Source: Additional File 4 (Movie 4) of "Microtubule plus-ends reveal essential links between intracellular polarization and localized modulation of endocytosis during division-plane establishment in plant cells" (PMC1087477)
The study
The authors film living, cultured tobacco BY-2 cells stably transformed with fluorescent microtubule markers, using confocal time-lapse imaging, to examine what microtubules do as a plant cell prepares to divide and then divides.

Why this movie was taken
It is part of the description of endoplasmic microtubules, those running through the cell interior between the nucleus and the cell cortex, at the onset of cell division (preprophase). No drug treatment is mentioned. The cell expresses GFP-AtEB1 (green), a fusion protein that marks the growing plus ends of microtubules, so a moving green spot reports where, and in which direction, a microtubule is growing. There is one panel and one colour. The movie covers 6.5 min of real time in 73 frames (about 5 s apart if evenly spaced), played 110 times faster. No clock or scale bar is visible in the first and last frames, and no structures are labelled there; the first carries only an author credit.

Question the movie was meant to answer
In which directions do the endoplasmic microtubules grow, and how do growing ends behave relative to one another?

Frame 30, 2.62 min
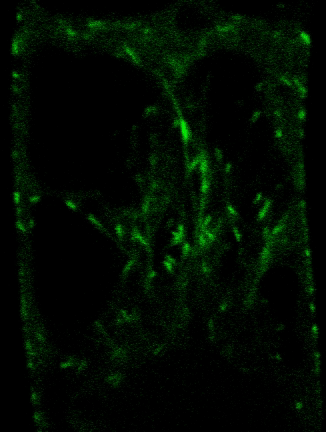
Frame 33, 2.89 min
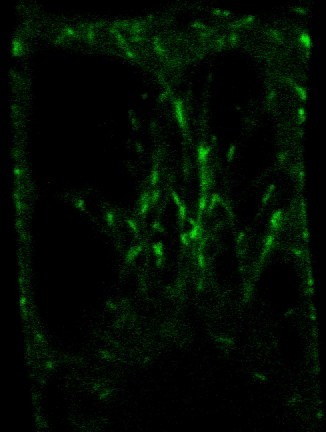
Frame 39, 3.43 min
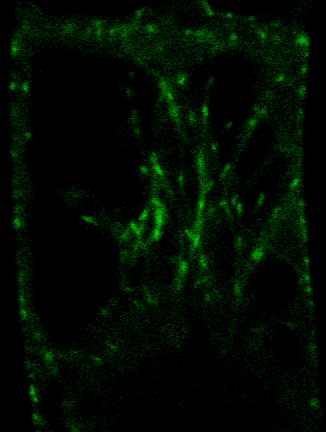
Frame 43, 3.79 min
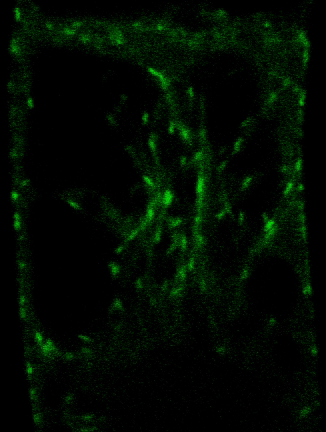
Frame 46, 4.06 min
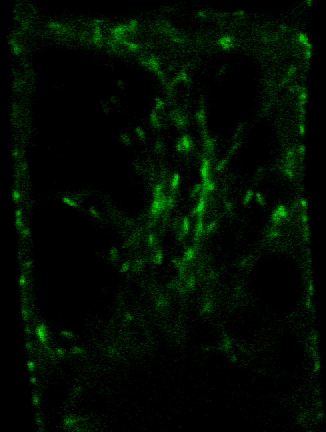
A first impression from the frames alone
Growing ends advance into space that looked like vacuole, and thin strand-like lines appear along their paths. Seen: the upper vacuolar lobe is almost free of comets early on. From about 2.5 min isolated comets occur in it, at first with little or no cytoplasmic haze. By 5.3-6.1 min several sit at the tips of faint straight lines that run back to the facing branch. Known: vacuolated cells have transvacuolar strands bounded by tonoplast, and a microtubule cannot lie free in the vacuole. Inference: growing ends, alone or with actin, may lead or stabilise new thin strands, rather than only filling existing ones. The comets may instead run in pre-existing strands too thin to see, or in a cytoplasmic sheet that drifts into focus. The order of comet and strand is the unusual point, and the notes do not address it.

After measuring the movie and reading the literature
Microtubule tips in apparently empty vacuole: order unresolved
In one dividing tobacco cell, growing microtubule tips appear in areas that looked like empty vacuole, but this movie cannot show whether they arrive before the thin cytoplasmic strands, because it is a single optical slice with faint signal cut to black, and on one of four paths examined the strand was visible first.

The test that would decide this, z-stacks with a vacuole-membrane marker, cannot be run on these files. What follows rests on one cell and one optical slice.

A vacuolated plant cell carries its microtubules in cytoplasmic strands wrapped by vacuole membrane. The reader saw growing tips (EB1 comets) in space that looked like vacuole, with strand-like lines later along their paths, and suggested that tips might lead new strands.

The entry of comets is seen, in both upper lobes. The left lobe holds none in frames 15-26 and several per frame from about frame 33; the right lobe follows, while nucleus and deep vacuole stay empty. A fan of comets with thin tails advances in frames 54-62.

The order is unresolved. In 10 of 17 tracks through dark space the path was brighter after the comet (p=0.035), but the tracks were chosen for being dark beforehand, the difference becomes borderline with a looser cut, and in 10 of 17 the path was dark again within 4-8 frames. The path-minus-flank score shows no new line (6 of 17), and signal behind comets decays within about four frames, as EB1 near a growing tip would. Of four paths, one on the right shows a strand in frames 37-47 before its bright comet-tipped line, two on the left were dark until comets came, and one was uninformative. Since 98.7% of vacuole pixels are exactly zero, dark does not mean empty.

Out-of-plane movement is the likeliest cause, as inference. Haze and comets rise together. Five early left-lobe tracks are about half as bright as those at the cortex, though single microtubules could also look dim. In one event in Movie 5 a fan of comets appears within about three frames while the nucleolus changes outline, much faster than growth at 5.9 um/min. Against it, the main movie's nucleus and background are steady, and neither brightness nor width of left-lobe comets changes significantly with time. Routes are re-used (9 pairs), but signal between passages is low rather than absent, so this does not prove a hidden strand.

The paper reports that microtubules emerge in preprophase and fragment the vacuole, and that oryzalin but not latrunculin B disorganises the cytoplasm. Its figure of this movie stops at 48 s; it does not address order. A review credits actin with shaping strands, and 3-D work shows thin strands and sheets.

Conclusion: comets in apparently empty space are real; the comet-first order is probably a product of single-plane, clipped imaging; strand formation by tips is neither shown nor excluded.

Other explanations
A. Growing ends push or stabilise new strands (about 10%). For: path signal lower before than after in dark tracks (10-12 of 17); left A and B dark first; oryzalin disorganises the cytoplasm and latrunculin B does not (paper Fig. 3G-H). Against: selection bias; no lasting line behind most comets; right-front strand seen first; clipped blacks.
B. Actin-led strands form and microtubules follow within about a minute (about 15%). For: a review credits actin bundles with invaginating into the vacuole and shaping strands in BY-2, at early G1. Against: the source paper reports normal cytoplasmic configuration in latrunculin B; no actin image exists here, so untested.
C. Comet tails mistaken for strands (about 8% as the whole explanation; probably contributes). For: signal behind comets decays within about 4 frames. Against: does not explain the wide right-front strand.
D. Noise, splicing or bleaching (under 2%). Frames 1-4 are near-duplicate title frames and brightness falls in fr 5-8; fr 9-73 are continuous, and comets move about 3-8 px/frame over 5 or more frames.

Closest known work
Nearest: PMC1087477 (opened; source). Same: microtubules cross and divide the vacuole at preprophase and are needed for cytoplasmic order. Left as new: only the order of comet and strand, which this movie does not settle. PMC9967756 (opened in part, review): BY-2 cells accumulate transvacuolar strands at G2, and actin is proposed to shape strands at early G1; no plus-end imaging in the section read. PMC1190192 (opened in passages): thin tubular strands and tonoplast sheets in 3-D in tobacco suspension cells; no microtubule imaging in the passages read. Kutsuna and Hasezawa 2002 and Hoffmann and Nebenfuhr 2004 were seen only in reference lists and not opened.

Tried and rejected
Whole-stage drift as the full explanation: not supported, nucleus and deep vacuole stay constant. Progressive sharpening or brightening of left-lobe comets as proof of focus shift: not significant. Late left-lobe comets versus cortex: no significant difference (p=0.15, n=5). A path-minus-flank ridge appearing after passage: not found. Opposite-direction comets as evidence of an occupied path: 0 of 9 pairs, though one inward right-lobe track (fr 41-45) runs near the later outward line. My earlier statement that re-used paths go almost black between comets was too strong and is withdrawn. A first run of the focus test failed with an error and was rerun as a check. Movies 9 and 10 are phragmoplast stage with no clear vacuole; Movie 8 too sparse as viewed. Literature searches 22-24, 30, 31, 35 and 38 found no paper that tests the order.

